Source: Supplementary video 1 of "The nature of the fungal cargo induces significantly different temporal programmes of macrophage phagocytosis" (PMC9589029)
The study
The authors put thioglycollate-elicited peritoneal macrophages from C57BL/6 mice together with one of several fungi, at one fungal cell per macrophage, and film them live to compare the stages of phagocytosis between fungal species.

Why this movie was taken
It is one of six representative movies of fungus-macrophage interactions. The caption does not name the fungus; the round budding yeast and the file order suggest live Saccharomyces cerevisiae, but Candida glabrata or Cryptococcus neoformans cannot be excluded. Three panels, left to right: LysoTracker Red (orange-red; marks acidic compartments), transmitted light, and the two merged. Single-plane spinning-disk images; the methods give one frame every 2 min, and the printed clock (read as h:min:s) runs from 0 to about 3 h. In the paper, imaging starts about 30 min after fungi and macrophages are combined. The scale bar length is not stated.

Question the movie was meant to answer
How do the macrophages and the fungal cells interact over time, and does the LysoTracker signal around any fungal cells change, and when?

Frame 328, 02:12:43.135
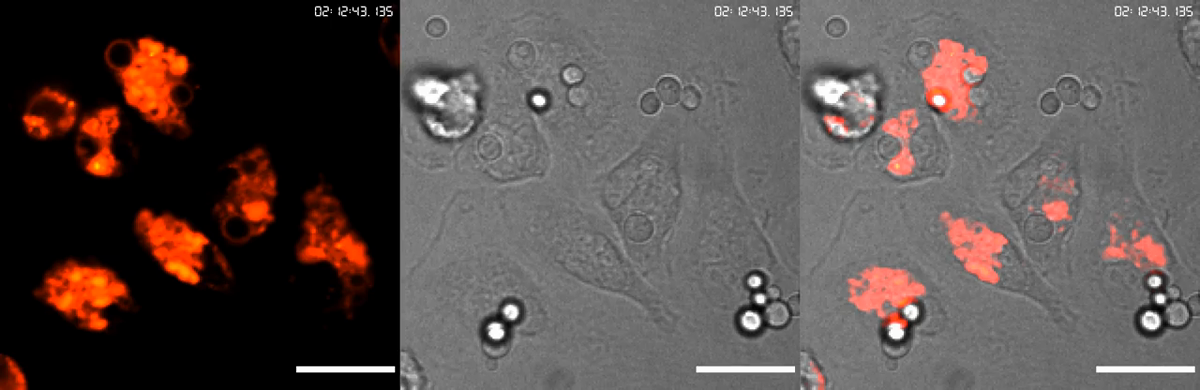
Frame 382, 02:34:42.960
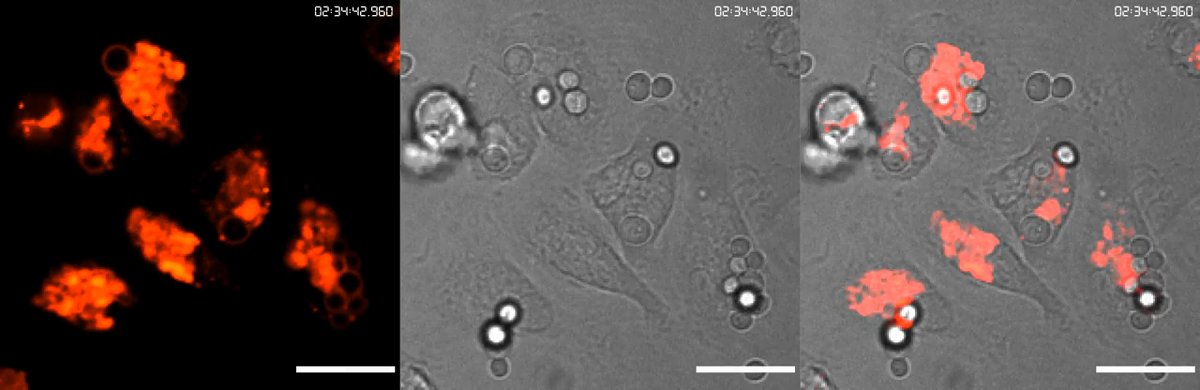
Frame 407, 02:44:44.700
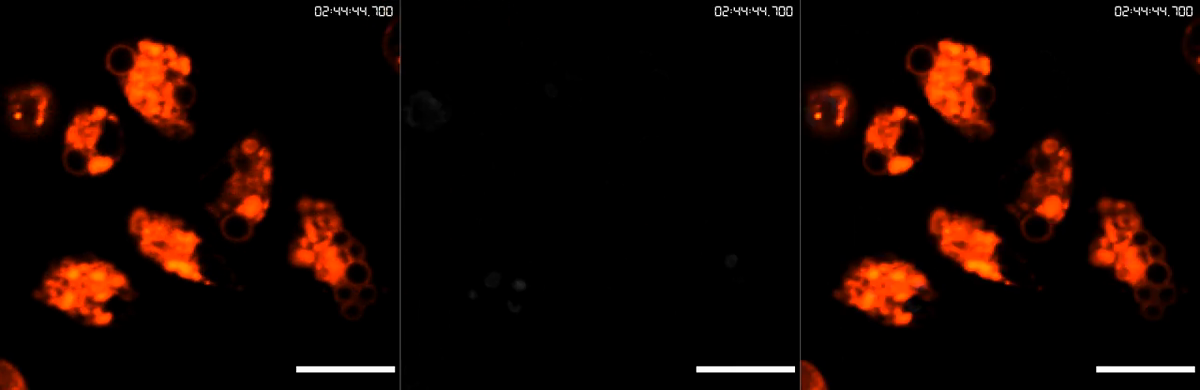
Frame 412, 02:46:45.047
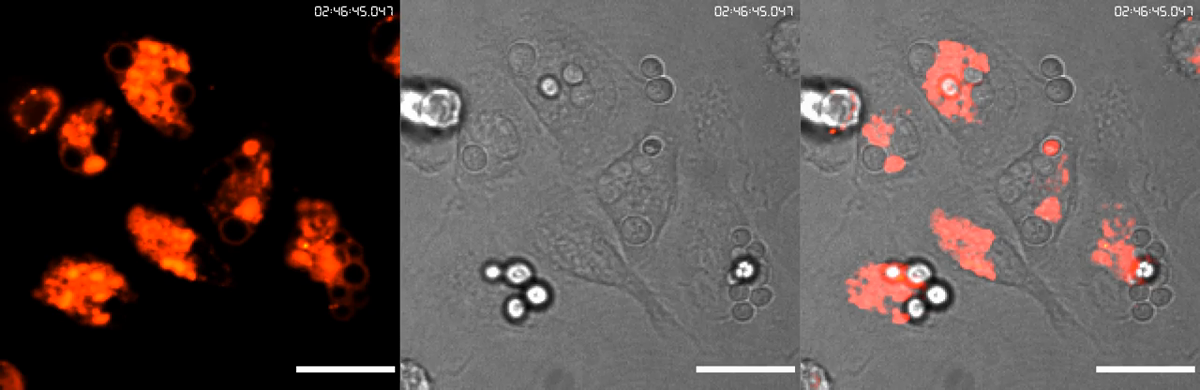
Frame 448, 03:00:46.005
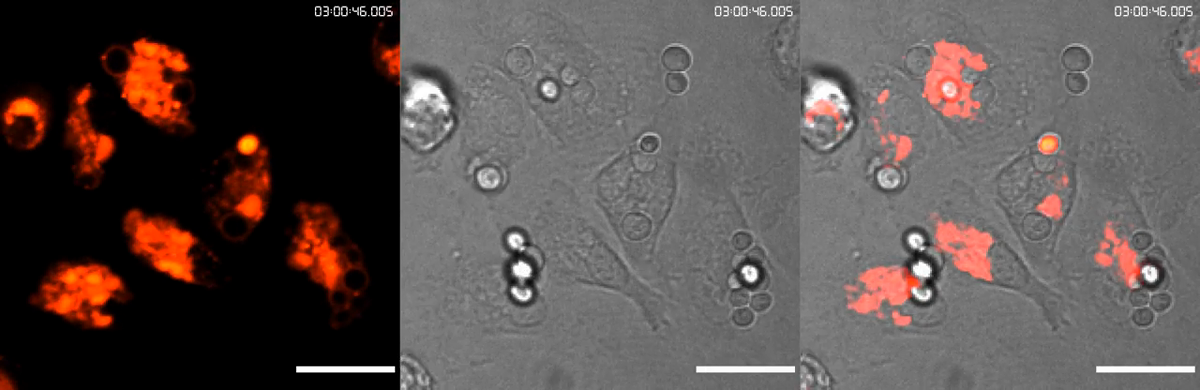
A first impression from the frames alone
One newly engulfed yeast switches abruptly from a hollow LysoTracker ring to a filled disk while older yeasts in the same cell stay hollow. Seen: the yeast is refractile and outside at 2 h 34 min, inside with a hollow ring at 2 h 38 min, partly filled at 2 h 44 min and an even disk at 2 h 46 min. In transmitted light it turns dark and compact over the same interval. The large ringed yeast and the older yeast touching it do not change. Inference: the yeast's wall or membrane probably became permeable, perhaps after lysosomal fusion, in one compartment only. Two yeasts that entered earlier resisted, so time inside does not set the outcome; yeast age, size or prior damage, or the fusion history of that phagosome, might. Death is unproven.

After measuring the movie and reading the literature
An engulfed yeast suddenly lets dye in
Six to eight minutes after a macrophage swallowed it, one yeast cell abruptly filled with an acid-seeking dye, changed its optics and looked slightly smaller, while the two older yeasts in the same macrophage kept the dye out; this probably marks its death, a sign already published for another fungus.

Not testable here: there is no viability reporter, impermeant dye or z-stack, so membrane failure and death stay inferences. The count is one yeast out of about 11 internalised fungi visible in the field, and one of three in its own macrophage.

What is seen is clear. The yeast is outside at 2:34 and inside, with a faint acidic ring, at 2:36. It stays hollow until about 2:42. At 2:44 dye is present throughout; the centre rises from 16 to 206, then 317, and reaches 438 by 3:00. The 2:44 image is a uniform, dimmer disk. By 2:46 the interior has strong internal contrast (core SD 10-11 at 392-402, 20-27 after) and the fitted outline is about a tenth smaller, while the large yeast is unchanged. The two older yeasts stay hollow.

Some measurements are weaker than the first reader's words. Mean darkness hardly changes, contrast was already high in the first image inside, and an ellipse fit was noisy about size. Transmitted light is black at 2:44, so the order of events is lost.

An overlying lysosome is the main artefact to fear, since such bodies occur in this movie. Here the bright disk follows the yeast outline to the end and the yeast's own optics change, so I hold this unlikely.

The same kind of event occurs in one of the five other movies: in video 2 two hypha-like compartments and a round body fill, the tip darkening but the round body not clearly. I found none in videos 3-6, sampled coarsely.

The source paper scores halos and bulk killing at 16 h; Figs 4, 7, 8 and 10 show no dye-filled yeast that I could identify. A later paper with overlapping authors describes the phenomenon in C. albicans, ties it to growth arrest, refractive change and GFP loss, and shows a switching and a non-switching fungus in one sequence. So 'became permeable, probably dying' is well supported by analogy, whereas wall failure and lysosomal fusion as trigger are not shown.

What is left is small: the known death sign in a round yeast of unstated species, six to eight minutes after uptake, with earlier arrivals intact. Prior damage to that yeast would explain it as well as selective killing. Counting switches and delays with a viability reporter would decide.

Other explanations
1. Lysosome over or under an intact yeast (about 0.05). For: round bright bodies with no yeast outline occur beside a hollow yeast in the left macrophage and in mmc3. Against: here the disk matches and follows the yeast outline from 412 to the end, with changed yeast optics. A z-stack would settle it; none exists.
2. Focus change only (about 0.02). Against: the neighbours keep their appearance; defocus does not take the centre from 16 to 438.
3. Yeast damaged or dying before uptake (about 0.25; compatible with the main explanation). It excluded dye at four time points inside (387-402), so it was not already open, but hidden damage is untestable here.
4. Living yeast whose cytosol or vacuole acidified and took up dye (about 0.1). Against: uniform filling to the rim and the optical change. Not formally excluded.
5. Display or encoding artefact (below 0.01): neighbours do not change; only transmitted light is missing at 2:44.

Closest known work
PMC11482207 (opened), overlapping authors. Same: macrophages with LysoTracker Red on the same spinning-disk system; a C. albicans cell first ringed by a halo then becomes permeable to the dye (by 60 min in its Fig. 5), with growth arrest, refractive-index change and GFP loss, read as death. The same figure follows a second fungal cell that stays dye-free for the whole sequence, so one-switches-one-does-not is already published. Left as new: a round, non-filamentous yeast (species unstated, probably S. cerevisiae), 6-8 min after entry, beside hollow yeasts that entered the same macrophage earlier.
PMC11050866 (opened by keyword): LysoTracker loss as phagosome leakage with Cryptococcus; a different event, no dye entry into yeast in the passages read.
PMC4238376 (opened by keyword): LysoTracker movies with Candida; no dye-filling in the passages read.
PMC4006850 (abstract only): live and heat-killed C. glabrata compared by phagosome acidity.

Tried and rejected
Left macrophage bright body (402-447): no yeast outline, so not a second filled yeast.
mmc3 round bright body: offset from the yeast outlines, not counted.
Bright-blob threshold search: returned lysosomes and the scale bar everywhere; uninformative, so it gives no negative evidence.
Ellipse fit: noisy, partly against shrinkage; circle fit with the large yeast as control used instead.
Blank transmitted frame 407: not recoverable.
Mean darkness: weak and overlapping; internal contrast is the clearer measure.
Wider sampling of mmc3-6: no clear case, low sensitivity.

